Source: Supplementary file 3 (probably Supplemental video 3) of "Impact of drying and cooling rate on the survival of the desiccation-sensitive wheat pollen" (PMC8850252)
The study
The authors dry mature wheat pollen slowly or quickly, cool it at different rates, and measure water content, viability and ice formation.

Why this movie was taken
It belongs to a set of cryomicroscopy recordings combining drying treatments with slow or fast cooling/warming. This file is most likely fresh, undried pollen of wheat line TRI 3633 under the fast program. The supplement's list and the main text number the videos differently, so the treatment is not certain; pollen fast-dried for 5 min is the main alternative. Grains were dusted onto a glass plate in a temperature-controlled stage and filmed by light microscopy; no stain or fluorescent marker is described. Single panel. The red label gives the phase (cooling or heating) and stage temperature, not time. Fast program: 20 to −40 °C at 150 °C per min, 3 min hold at −40 °C, back to 20 °C at 150 °C per min, recorded at 30 frames per s. Playback may differ from real time. No scale bar is seen in the first and last frames; the field may shift.

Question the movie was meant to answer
Does the appearance of the pollen grains or their surroundings change during cooling, holding and warming, and if so, at what temperatures?

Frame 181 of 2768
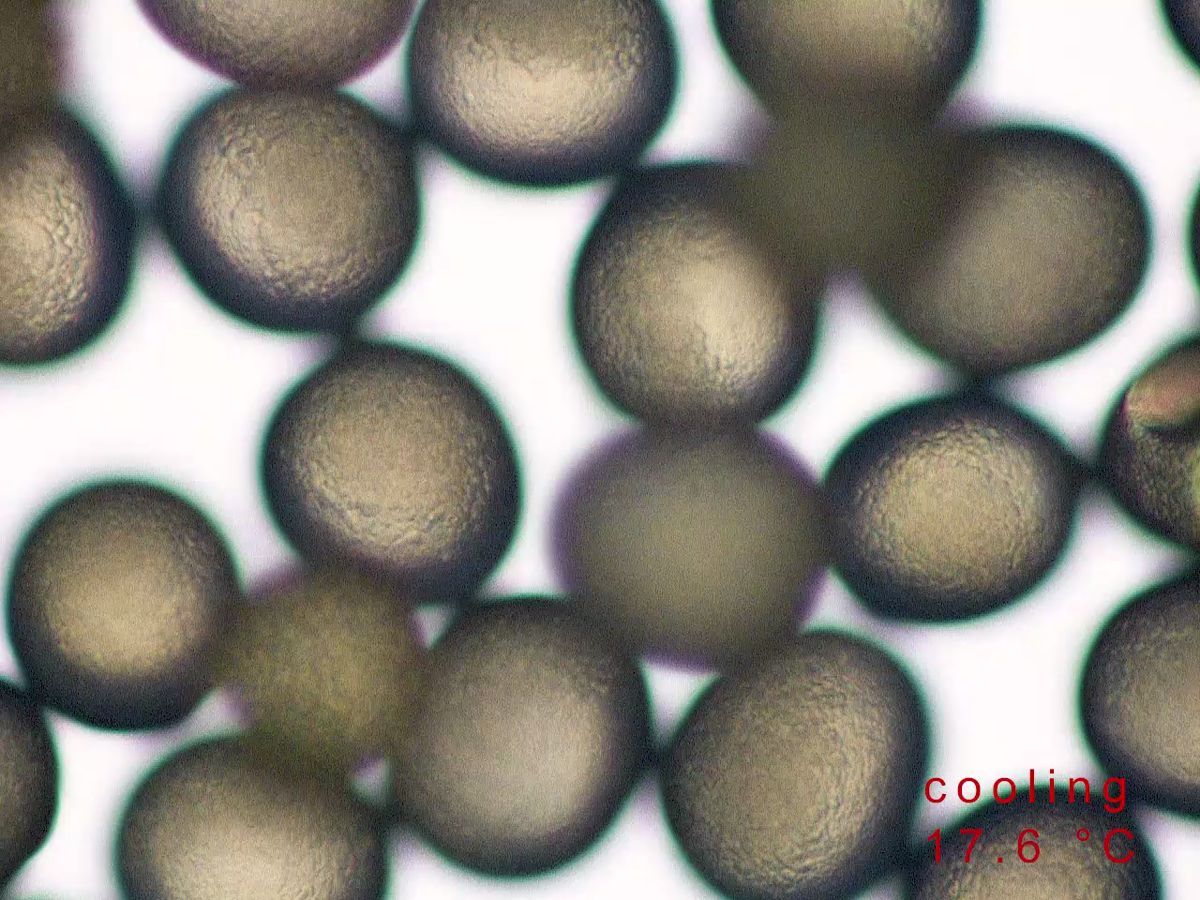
These are fresh, mature wheat pollen grains lying dry in air; the movie's opening title names them and says that it runs in real time. In wheat, each grain is a large vegetative cell packed with starch and carrying two sperm cells, enclosed by an inner intine and a tough outer exine with a single pore. On a stigma the grain takes up water and pushes a tube out through that pore. Wheat pollen is shed with a lot of water and active metabolism, and it tolerates drying poorly. That makes it hard to bank: the water that keeps the cell alive can also freeze, and ice inside it can tear its membranes. Fast cooling leaves little time for water to leave the cell, so the experiment probes whether that water supercools, and at what temperature it freezes.

At 17.6 °C, cooling has barely begun and nothing suggests ice. Most grains are plump and round to slightly oval, without the infolding of strong water loss, as expected of undried pollen; in a companion recording, naturally dried grains are angular and crumpled. The finely roughened texture probably combines exine relief with starch beneath, while the dark rims are largely refraction at the grain–air boundary. One grain at the field edge has a smooth, pale patch, perhaps its pore region or a local dent. Shape alone does not show viability.

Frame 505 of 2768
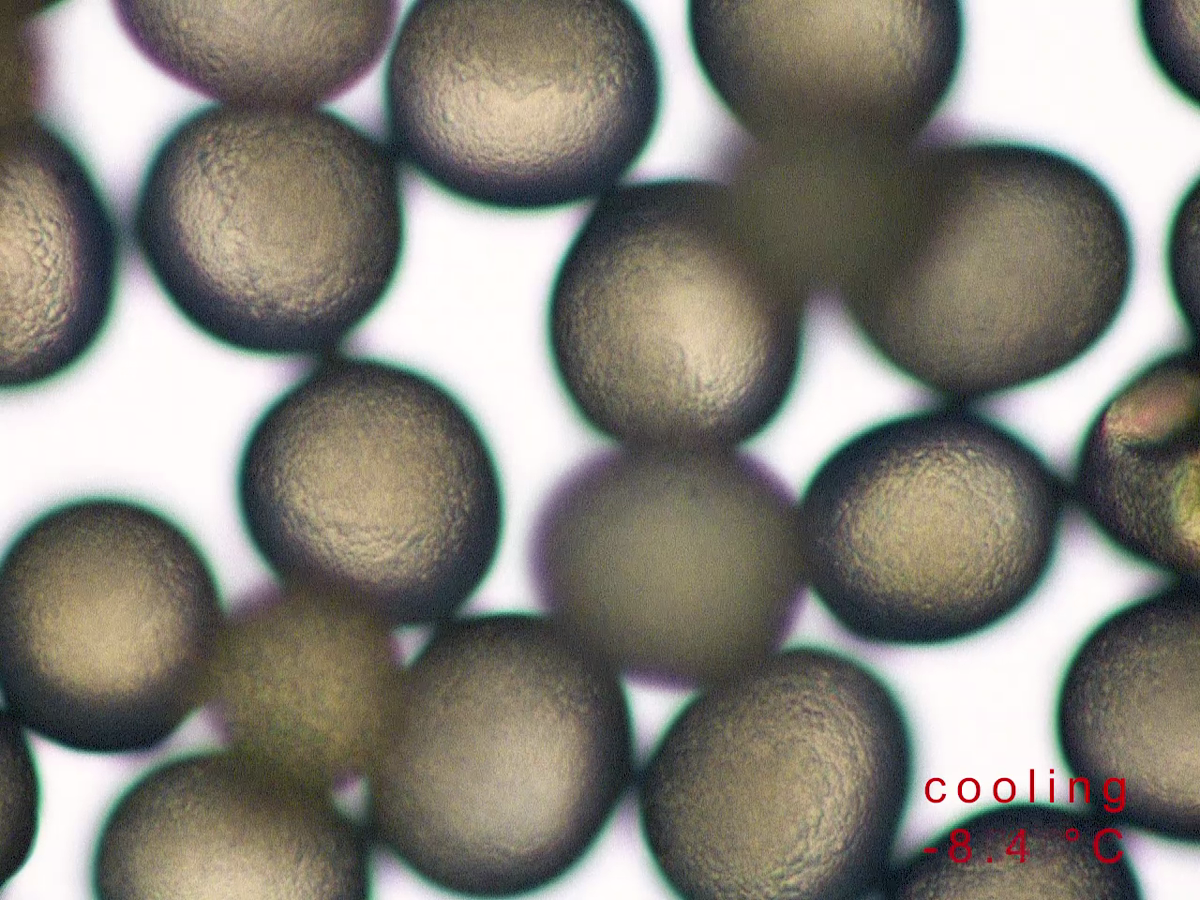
The pollen grains pass through 0 °C and reach −8.4 °C with no visible sign of freezing. They keep their plump outlines, translucency and surface texture, without the sudden darkening that often marks ice formation inside cells. As fresh, hydrated grains, they probably now hold supercooled water: sugars and other solutes lower its melting point, but likely by only a few degrees, so the remaining delay would reflect the lack of an effective ice nucleus. In air, no surrounding liquid is present to freeze first and seed the cytoplasm, and no frost appears between the grains. Small or early ice could still go unseen.

The grains also do not shrink noticeably. The label falls 26 °C over 324 frames, about 11 s at 30 frames per second, which matches the fast program and leaves little time for drying. The whole group moves together, so this is drift. It exposes more of the edge grain, whose folded, smooth-faced hollow makes a local dent or partial collapse likelier than a pore.

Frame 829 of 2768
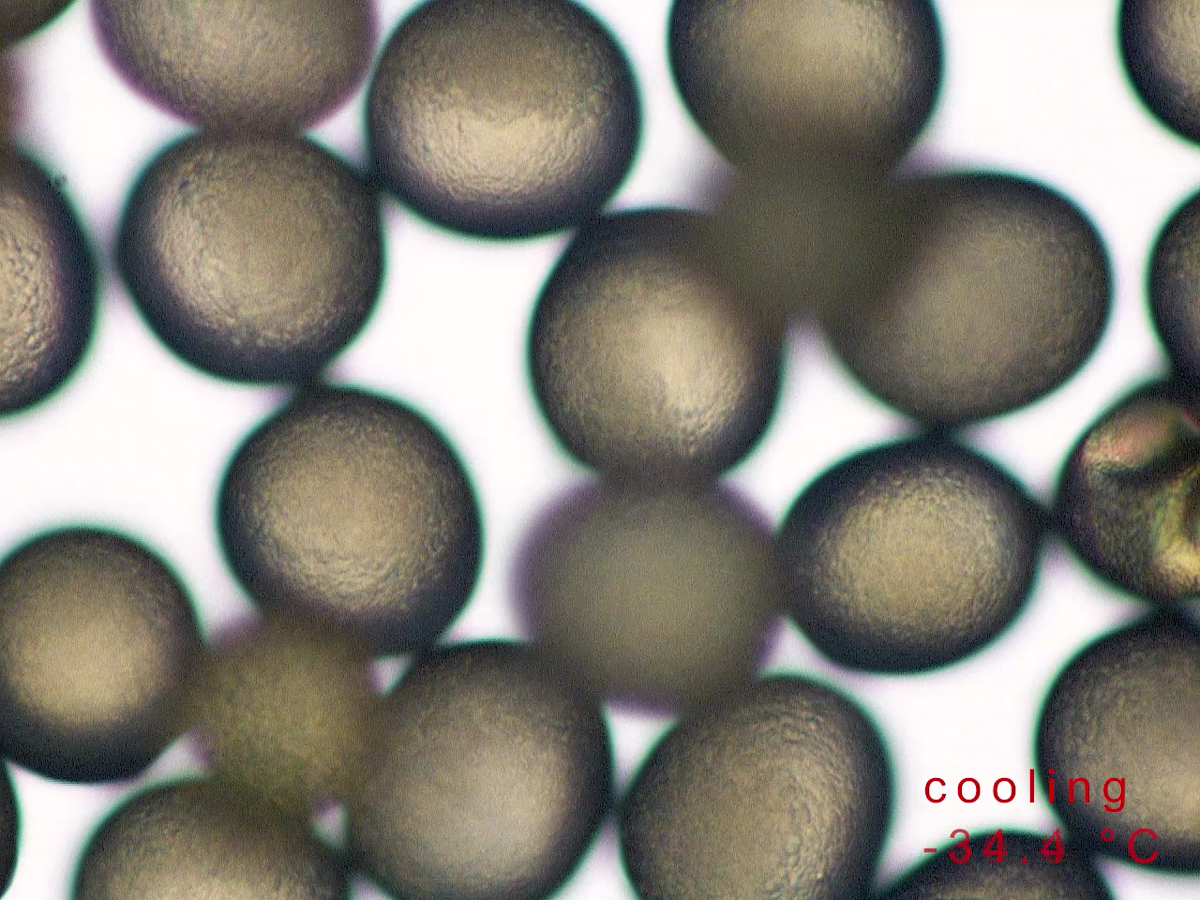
The pollen grains cool by another 26 °C, to −34.4 °C, without visibly freezing. Across the grains in focus, neither outline, translucency nor texture changes, and none darkens abruptly. The whole group drifts together, and the dented grain keeps its fold.

If the cytoplasm is still liquid, it is now deeply supercooled. Each grain would act as an isolated, wall-bound droplet, so ice in one need not seed its neighbours. In other systems, pure water droplets about the size of a cell freeze without a nucleus at roughly −35 to −38 °C, and solutes push that lower. In a companion recording, fresh grains of this line cooled at 1 °C per min mostly freeze near −34 °C, so at that label these grains should be on the verge of freezing, unless they lag behind the stage in such fast cooling. Alternatively, ice may already have formed unseen, since starch-filled grains scatter light strongly and could mask fine crystals.

A few tiny dark specks emerge beside the grain at the edge of the field opposite the dented one, but they keep one position while the grain drifts off them, so they are probably dust in the optics rather than frost.

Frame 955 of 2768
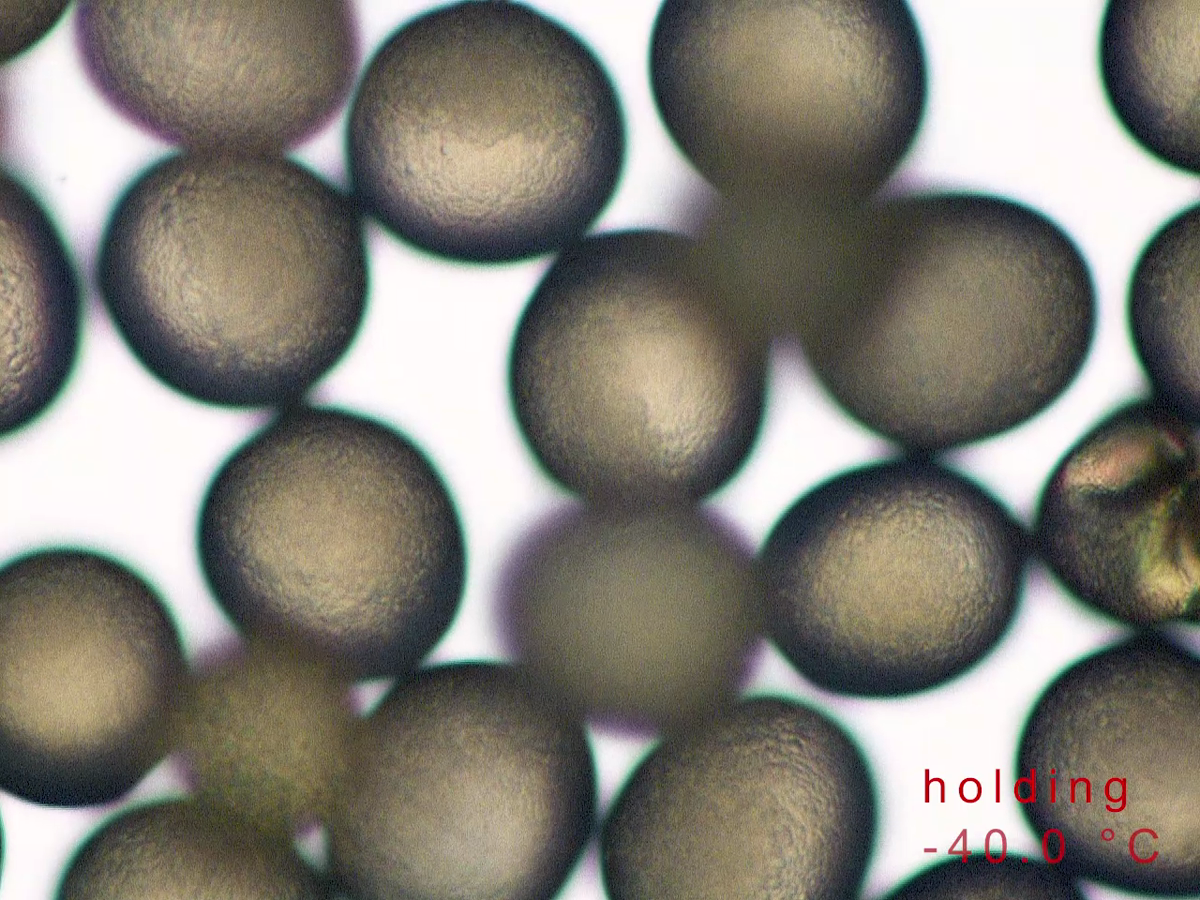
The pollen grains reach the labelled minimum, −40 °C, and begin the hold without visibly freezing. In-focus grains keep their outline, translucency and surface texture through −36 to −40 °C and for about 2 s afterward (at 30 frames per second). The dented grain keeps its fold.

By the label they have now passed the range where small pure-water droplets freeze without a nucleus, and also the roughly −34 °C at which fresh grains of this line freeze in the companion slow-cooling recording, yet show no sudden darkening. The simplest explanation is thermal lag: at 150 °C per min the grains are probably warmer than the stage reading, since they touch the glass over small areas and some sit on others. The steady drift of the whole field, not slowed by the end of cooling, may mean that parts of the stage are still contracting. Faster cooling also gives nucleation less time, and sugars, proteins and starch-bound water could keep the cytoplasm liquid to lower temperatures. Ice that formed unseen remains possible. The hold adds time for nucleation and for lagging grains to cool.

No frost is evident between the grains.

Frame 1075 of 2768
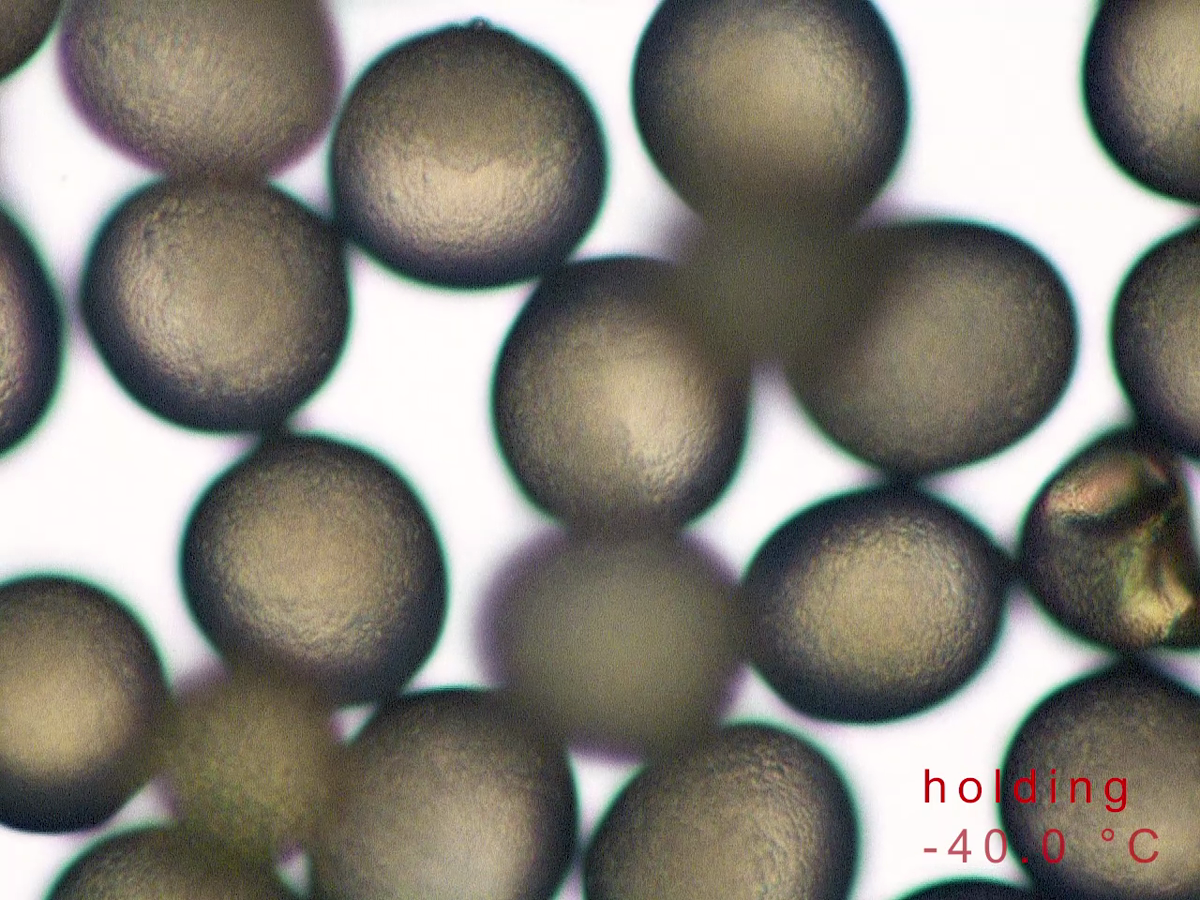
The pollen grains stay visibly unchanged for about 4 s more at a labelled −40 °C (at 30 frames per second), so the hold has not yet triggered any freezing that can be seen. In-focus grains keep their translucency and surface texture, and no grain darkens on its own. Ice nucleation is a matter of chance, so isolated grains with liquid, freezable water would be expected to freeze one by one once cold enough. The absence of even one such change may simply mean that the grains still lag behind the stage; cytoplasm too concentrated or viscous to nucleate readily, or ice that formed earlier without showing, are alternatives. The grains also do not shrink, as expected over seconds in the cold, when water evaporates very slowly.

Drift has brought the upper edge of one grain into view, with a small bump on its outline. It is probably the single pore seen in profile, with its raised rim and lid (operculum). Because that edge was out of view before, the bump cannot be called a new outgrowth, frost or leaked cytoplasm.

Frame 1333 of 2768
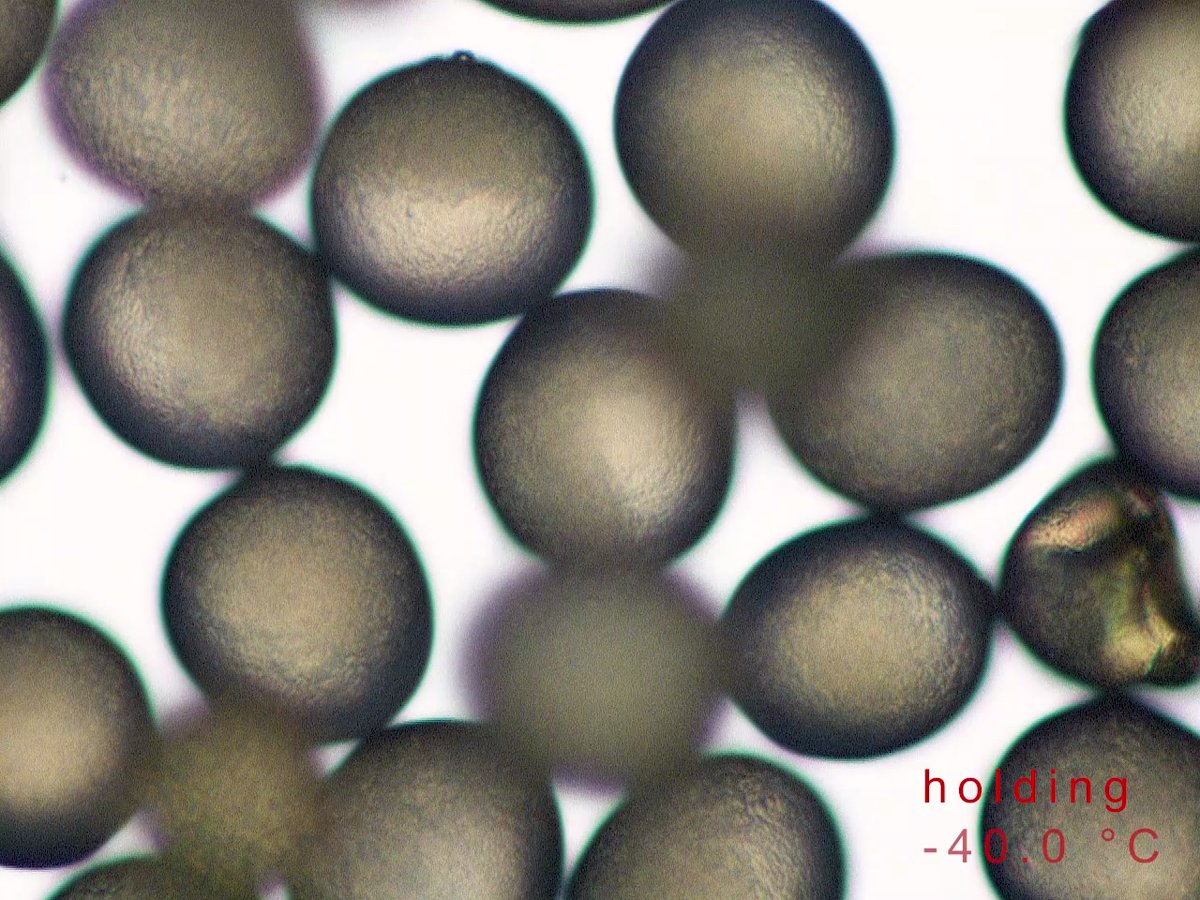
The pollen grains remain in the −40 °C hold, about 14 s after its label appeared, without any visible freezing. None darkens or changes translucency on its own, none shrinks, and the dented grain keeps its fold. Holding longer at a fixed temperature gives rare nucleation events more chances, and gives lagging grains time to approach the stage reading; the whole field still drifts, so the stage itself may not have settled. The quiet still cannot separate a supercooled or very viscous cytoplasm from fine ice hidden by starch.

The exine relief briefly looks coarser and the outlines slightly narrower, then both reverse across all the grains together, so this is refocusing rather than wall wrinkling or swelling. The bump seen earlier now shows as a tiny dome within a low rim, which strengthens its reading as the pore with its operculum. It does not lengthen or leak.

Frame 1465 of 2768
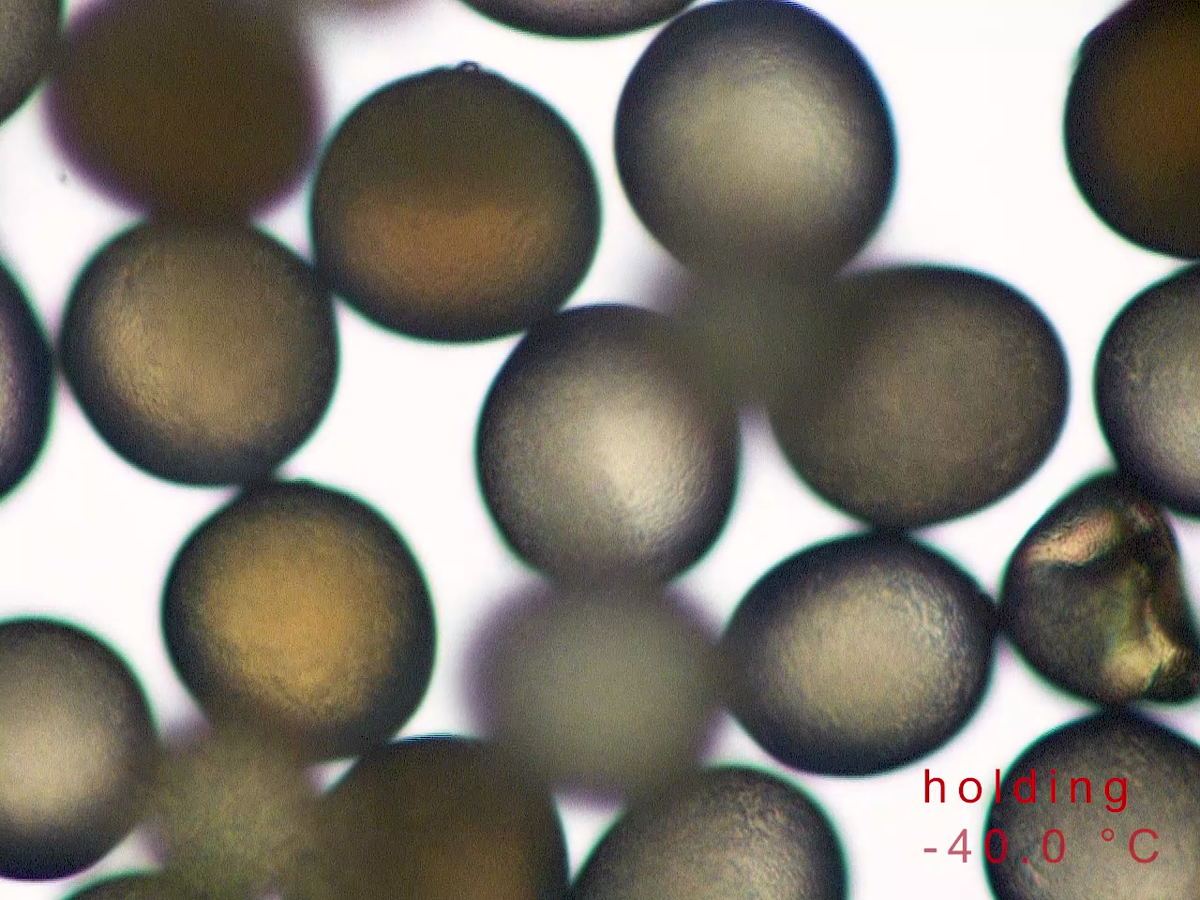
The water inside the pollen grains is now freezing, one grain at a time, starting about 18 s into the −40 °C hold. An out-of-focus grain near the field edge goes first, darkening throughout within 5 frames (under 0.2 s at 30 frames per second). Within the next 25 frames, a grain at the opposite edge, one below and then the pore-bearing grain darken strongly, and others dim partly, apparently caught mid-freezing. The background and several touching grains stay bright, so illumination is not the cause. This is most likely intracellular ice, whose many fine crystals scatter light. With no front spreading between grains, each probably nucleates independently.

These grains therefore held supercooled, freezable water, which makes hidden earlier ice or a fully immobilised cytoplasm unlikely for them. The clustered onset favours thermal lag: fresh grains in the companion slow-cooling recording froze mostly near −34 °C, so these may have been still approaching the stage temperature. The pore-bearing grain widens by about 2% as it darkens, while an unfrozen neighbour changes by about 0.1%, as expected if its water expands into ice. No grain bursts or leaks, yet such ice commonly tears membranes in other cells.

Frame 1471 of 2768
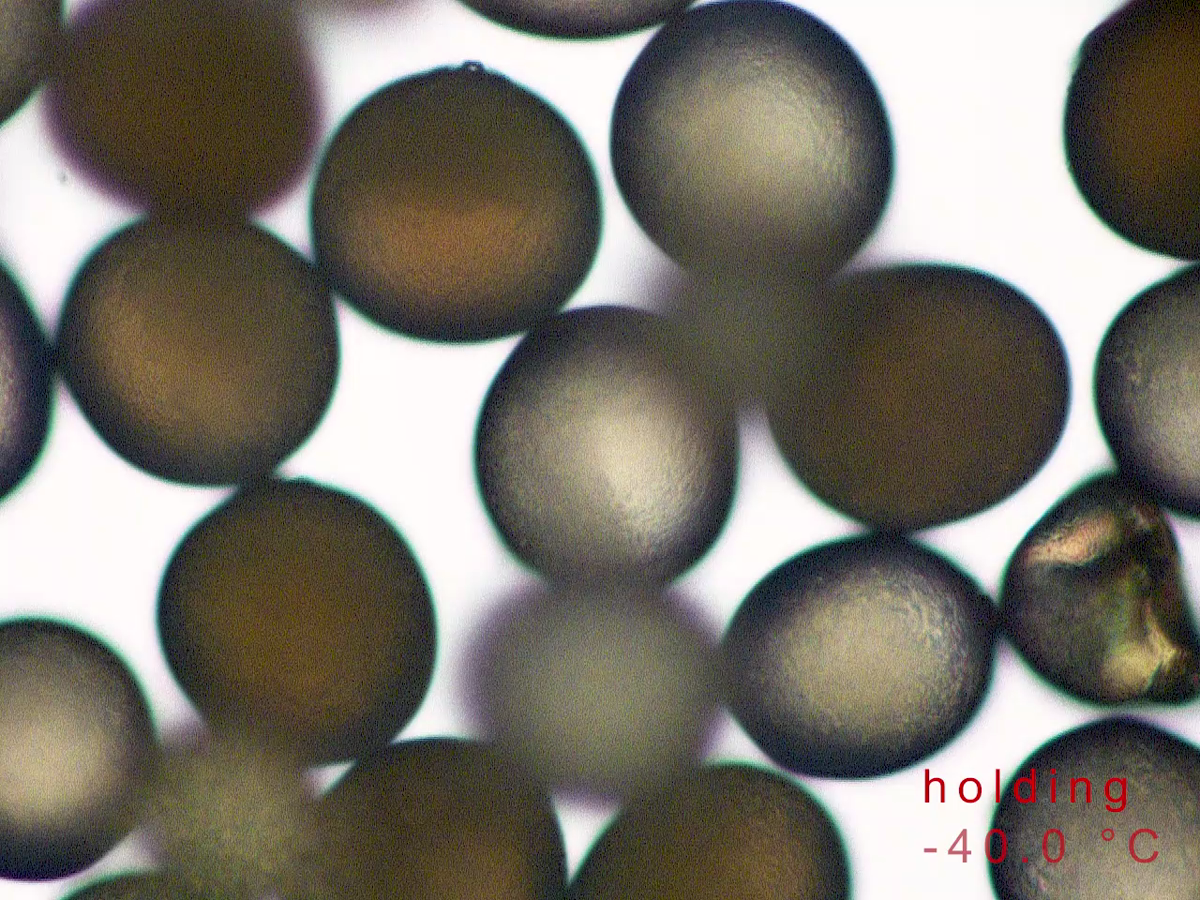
The freezing wave moves through more pollen grains, and those that were only half-dimmed now turn out to have been caught mid-freezing. The golden-looking grain goes dark within 4 frames, the oval grain loses its remaining translucency within 6, and a grain at the lower field edge darkens strongly in the same interval (0.2 s at 30 frames per second). Once ice nucleates in such supercooled cytoplasm, it probably spreads rapidly as many fine, light-scattering crystals. The pore-bearing grain's lower neighbour darkens too; one side stays paler, perhaps because the curved grain still focuses light there.

Several grains touching frozen ones stay bright, which again argues against ice passing readily through the walls. The golden-looking grain and the pore-bearing grain's neighbour widen by nearly 2% while a bright, unfrozen grain does not, which supports ice expansion inside them. The dented grain stays unchanged, perhaps because it holds little freezable water; collapsed grains in the companion recordings likewise stay clear in the cold. No grain bursts or leaks.

